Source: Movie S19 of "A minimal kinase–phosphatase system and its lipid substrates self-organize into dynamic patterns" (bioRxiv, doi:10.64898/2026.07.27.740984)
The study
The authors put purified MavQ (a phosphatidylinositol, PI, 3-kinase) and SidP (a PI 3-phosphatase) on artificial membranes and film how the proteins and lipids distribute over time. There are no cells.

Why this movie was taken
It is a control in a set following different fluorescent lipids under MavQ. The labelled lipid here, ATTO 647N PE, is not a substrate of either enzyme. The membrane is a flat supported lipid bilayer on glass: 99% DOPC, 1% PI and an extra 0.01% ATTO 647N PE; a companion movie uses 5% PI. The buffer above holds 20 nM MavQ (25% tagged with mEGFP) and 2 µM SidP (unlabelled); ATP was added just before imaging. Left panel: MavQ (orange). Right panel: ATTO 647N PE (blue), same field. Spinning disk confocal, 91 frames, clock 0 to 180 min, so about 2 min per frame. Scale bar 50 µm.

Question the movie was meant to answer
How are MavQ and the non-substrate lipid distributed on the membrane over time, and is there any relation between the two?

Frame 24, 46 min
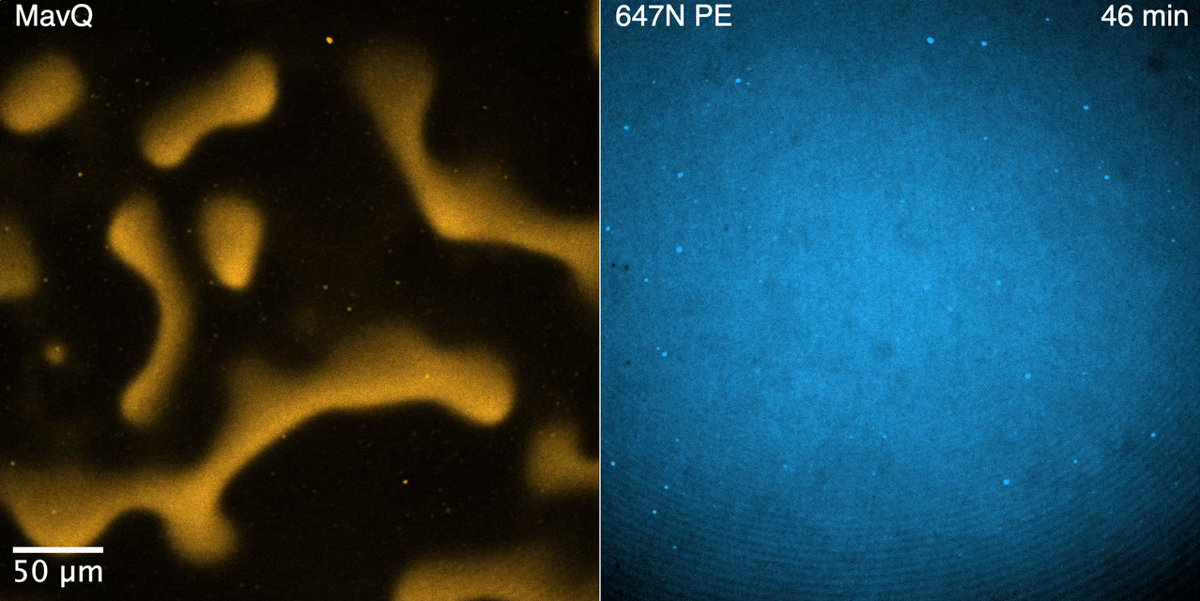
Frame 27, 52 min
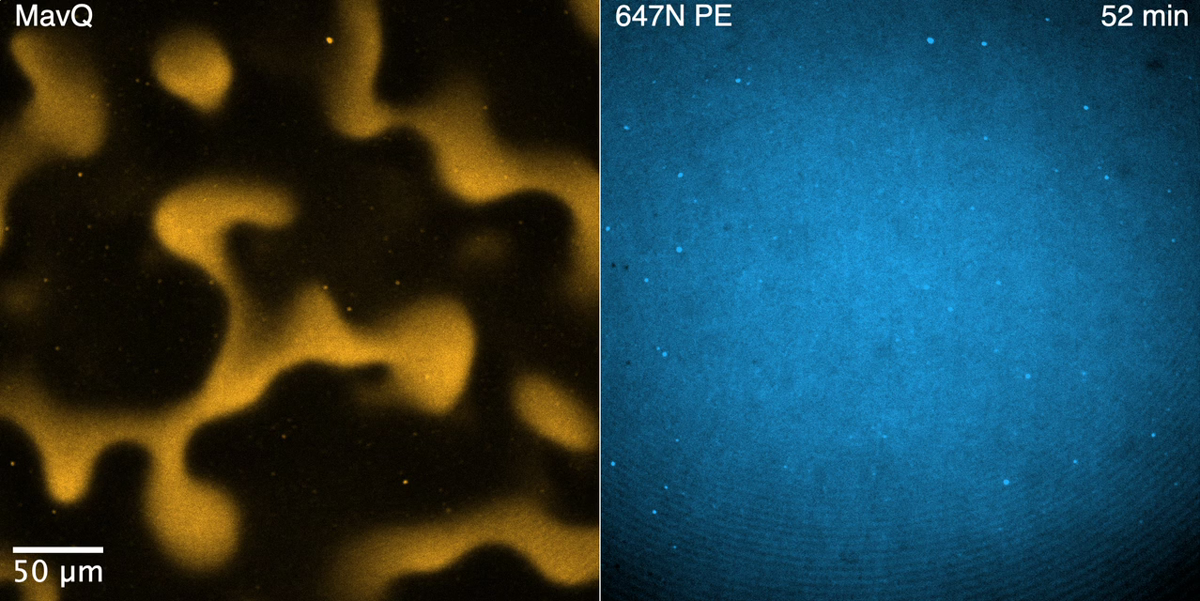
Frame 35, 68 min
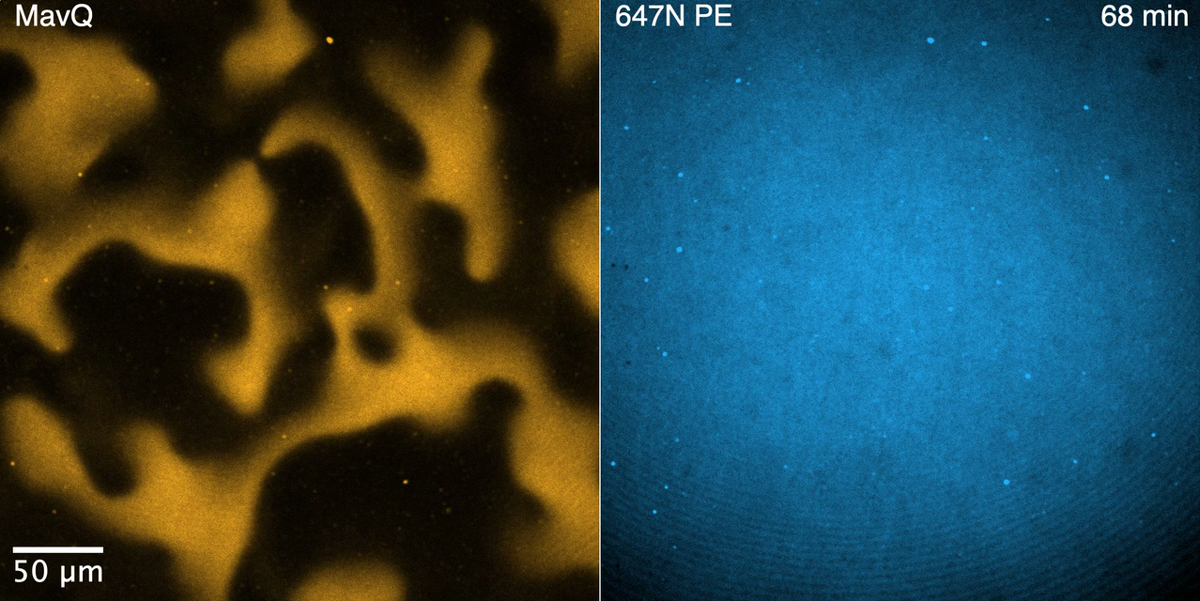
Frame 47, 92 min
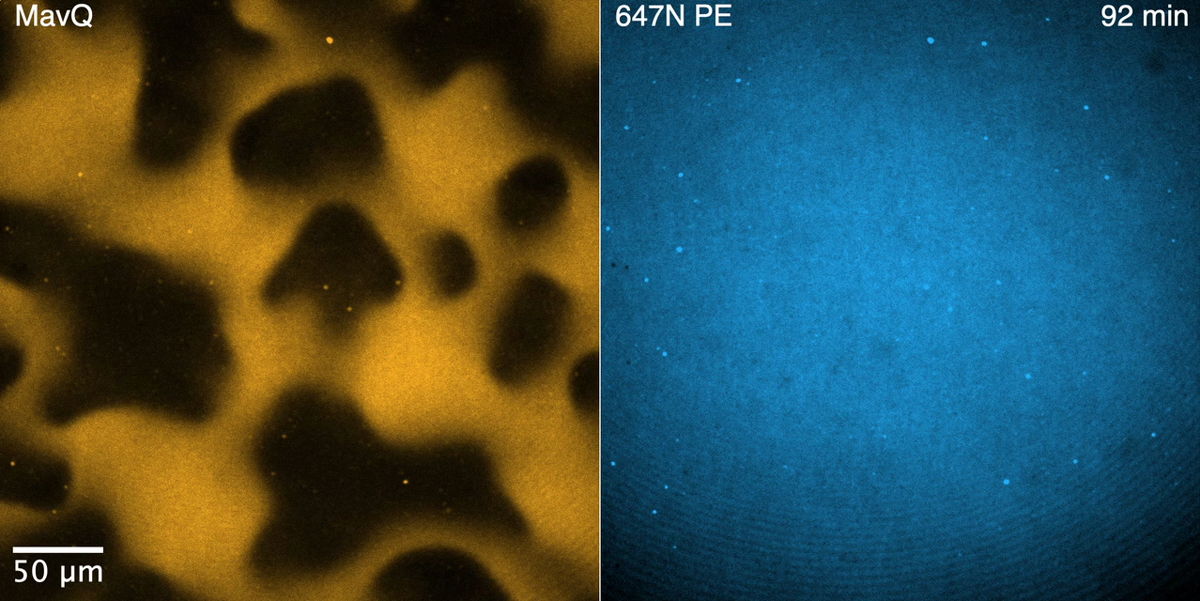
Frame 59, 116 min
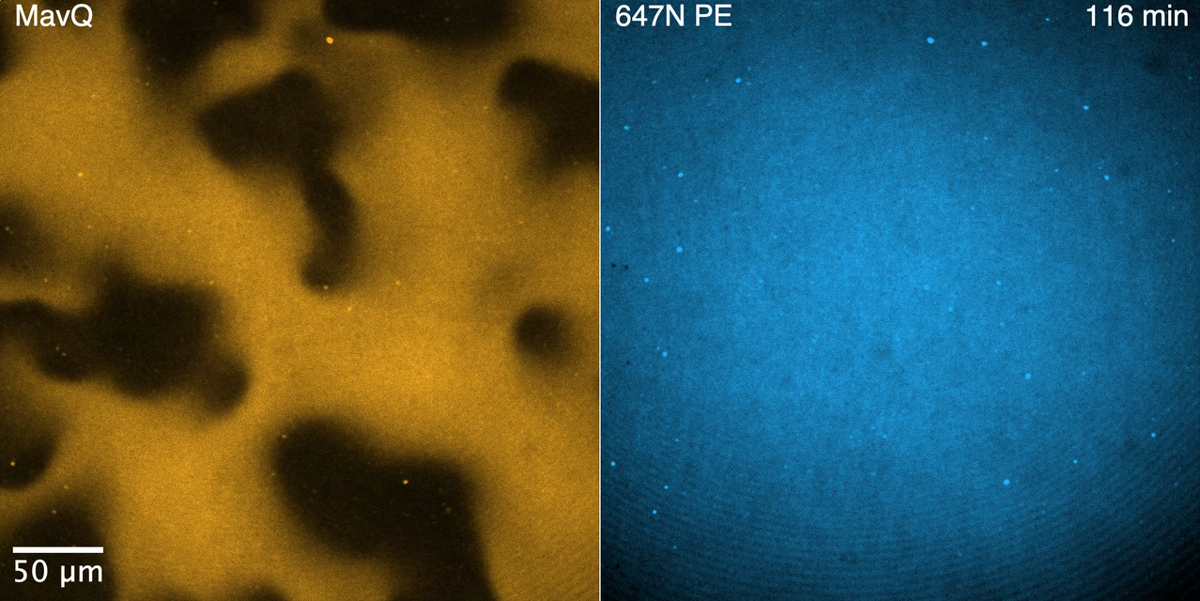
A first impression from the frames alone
The wave system drifts irreversibly into a MavQ-bound state instead of stopping with MavQ released. MavQ coverage rises from about a fifth of the field at 46 min to half at 92, about 70% at 116 and nearly all by 164-180 min. Bands become a network, then a perforated sheet, then a near-uniform layer. A slowly changing control variable seems to carry the system from waves to a single bound state. Running out of ATP with active SidP should favour release, so loss of SidP activity, build-up of PI3P or strengthening MavQ retention fit better (inference). The notes report that a companion at the same PI content still has bands at 180 min, so the drift is not simply fixed by composition.

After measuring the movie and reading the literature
Protein waves end in an unbroken bound layer
In this artificial membrane system the travelling bands of the lipid kinase MavQ slowly spread until, after about 165 minutes, the protein coats the whole field of view; this happened in two of the four movies examined at about the same composition, and its cause is untested.

MavQ makes PI3P and binds cooperatively to PI3P-containing membranes; SidP removes PI3P. Their contest makes bands of MavQ that travel over the bilayer. In this movie the bands spread, join, leave holes and end as one continuous layer.

The observation holds. Flat-field-corrected coverage goes from 25% at 46 min to 58% at 92, 76% at 116, 99% at 164 and 100% at 180 min, and other thresholds give the same course. Total bound signal rises almost in a straight line to 130 min. After the first hour the density inside the bands changes little, so the gain is mainly in area. Release events shrink from 8-9% of the field per frame to none by 170 min. The non-substrate lipid stays steady, which argues against lamp, focus or bilayer loss.

It is not the rule. Two of four movies with these protein doses and about 1% PI fill (S17, S19); S16 and S18 still carry bands at 180 min, with 18% and 29% coverage. Labelled lipids and the probe differ among them, so they are not clean replicates.

The interpretation is partly supported, and its cause is untested: SidP activity, ATP and reversal were not assayed. In S17 a PI3P probe rises to about 165 min and does not fall as the layer closes, which makes ATP exhaustion with working SidP less likely. That is one movie, and the limits matter. The added probe signal is spread evenly, so unspecific binding could produce it. My first reading, that probe contrast fades before MavQ contrast, disappeared after flat-field correction. Loss of SidP is possible. Slow MavQ loading and strengthening retention is at least as likely: binding on flat membranes takes hours and is boosted by the non-catalytic part of SidP. Against it, S18 nearly plateaus after about 120 min, and the rise does not follow simple diffusive supply.

The paper already describes this kind of ending: uniform coating 'occasionally following a transient period of pattern formation', assigned to low SidP ratios or high MavQ; Fig. S3A shows one condition patterned at 60 min and covered at 180. I did not find it stated that S17 and S19, used as pattern examples at 100-fold SidP, end this way; Figs. 3 and S6 show patterned frames. Elsewhere, an opposed lipid kinase and phosphatase drive large membranes to one product-rich state. This is a new case of a known kind. Adding fresh SidP, ATP or MavQ to a filled well would decide the cause.

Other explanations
1. ATP exhausted with SidP active, about 0.12. For: 1 mM ATP, no regeneration system in the listed buffer. Against: PI3P-probe signal does not fall in S17 (with the limits stated), and by my estimate 2 pmol MavQ would need about 5 turnovers per second to use 100 nmol in 3 h. ATP exhaustion with dead SidP stays possible.

2. Evaporation from the open well concentrating both proteins. For: open chamber, 100 uL; higher MavQ raises coverage at fixed ratio. Not tested; inside (c).

3. MavQ trapped independently of PI3P, about 0.1, overlapping (a). Against: smooth final layer at band density. No bleaching-recovery test.

4. Photodamage, about 0.05. Lit and dark wells gave similar late patterns at 5% PI and 10 nM MavQ (Fig. S2F); not tested at this condition.

5. Display, lamp or focus drift: unlikely, given steady PE brightness and texture and moving, fading holes.

6. Nominal dose alone sets the fate. Against: S16-S19 share protein doses and about 1% PI but 2 of 4 fill; S7 with half the SidP at 1% PI and 20 nM MavQ stays patterned (about 57% at 180 min). Lipid labels and the probe differ among these wells, so this is not a clean replicate set.

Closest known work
Nearest is the source preprint itself (PMC13483921; read as the supplied PDF, not under this id): same system, same kind of end state, reported for low SidP ratio or high MavQ. What is left as new: it also happens at 1% PI with 100-fold SidP, in 2 of 4 such movies, and its time course.

PMC8617498 (opened in passages): PIP5K and OCRL drive large areas of supported bilayer smoothly to a PI(4,5)P2-dominated state. Same: opposed lipid kinase and phosphatase, uniform product-rich end. Differs: no travelling waves first in those passages, other enzymes, size effect.

PMC8155659 (opened in passages): MinD with stronger membrane affinity gives standing waves. Same: binding strength controls pattern. Differs: changed by mutation, not over time; no full coverage in those passages.

PMC9177070 (abstract only): balance of MinD binding and release selects wave mode. PMC9470164 (abstract only): PIP5K binds its product cooperatively.

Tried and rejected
Withdrawn after re-measurement: I had read S17 as showing PI3P-probe contrast falling (11.8 to 6.0) while MavQ contrast held. With flat-field correction the probe difference falls with the MavQ difference (0.127 to 0.096 and 0.65 to 0.55, 78 to 114 min), and the probe-to-MavQ slope stays at 0.20-0.25 from 30 to 150 min. So the probe does not lose contrast first, and that argument against bleed-through fails.

Display or lamp drift was rejected from the steady PE channel. Otsu was dropped because it fails on a uniform field (55% at 180 min). A shared disturbance near 160 min was considered because S17 and S19 lose their last holes at similar times: closures are gradual, the lipid channels show no step, and S16 and S18 show none, so I dropped it. Diffusive (square-root) supply does not fit: exponent 1.1. Coverage of near-uniform, vignetted grid panels is not used as a number.

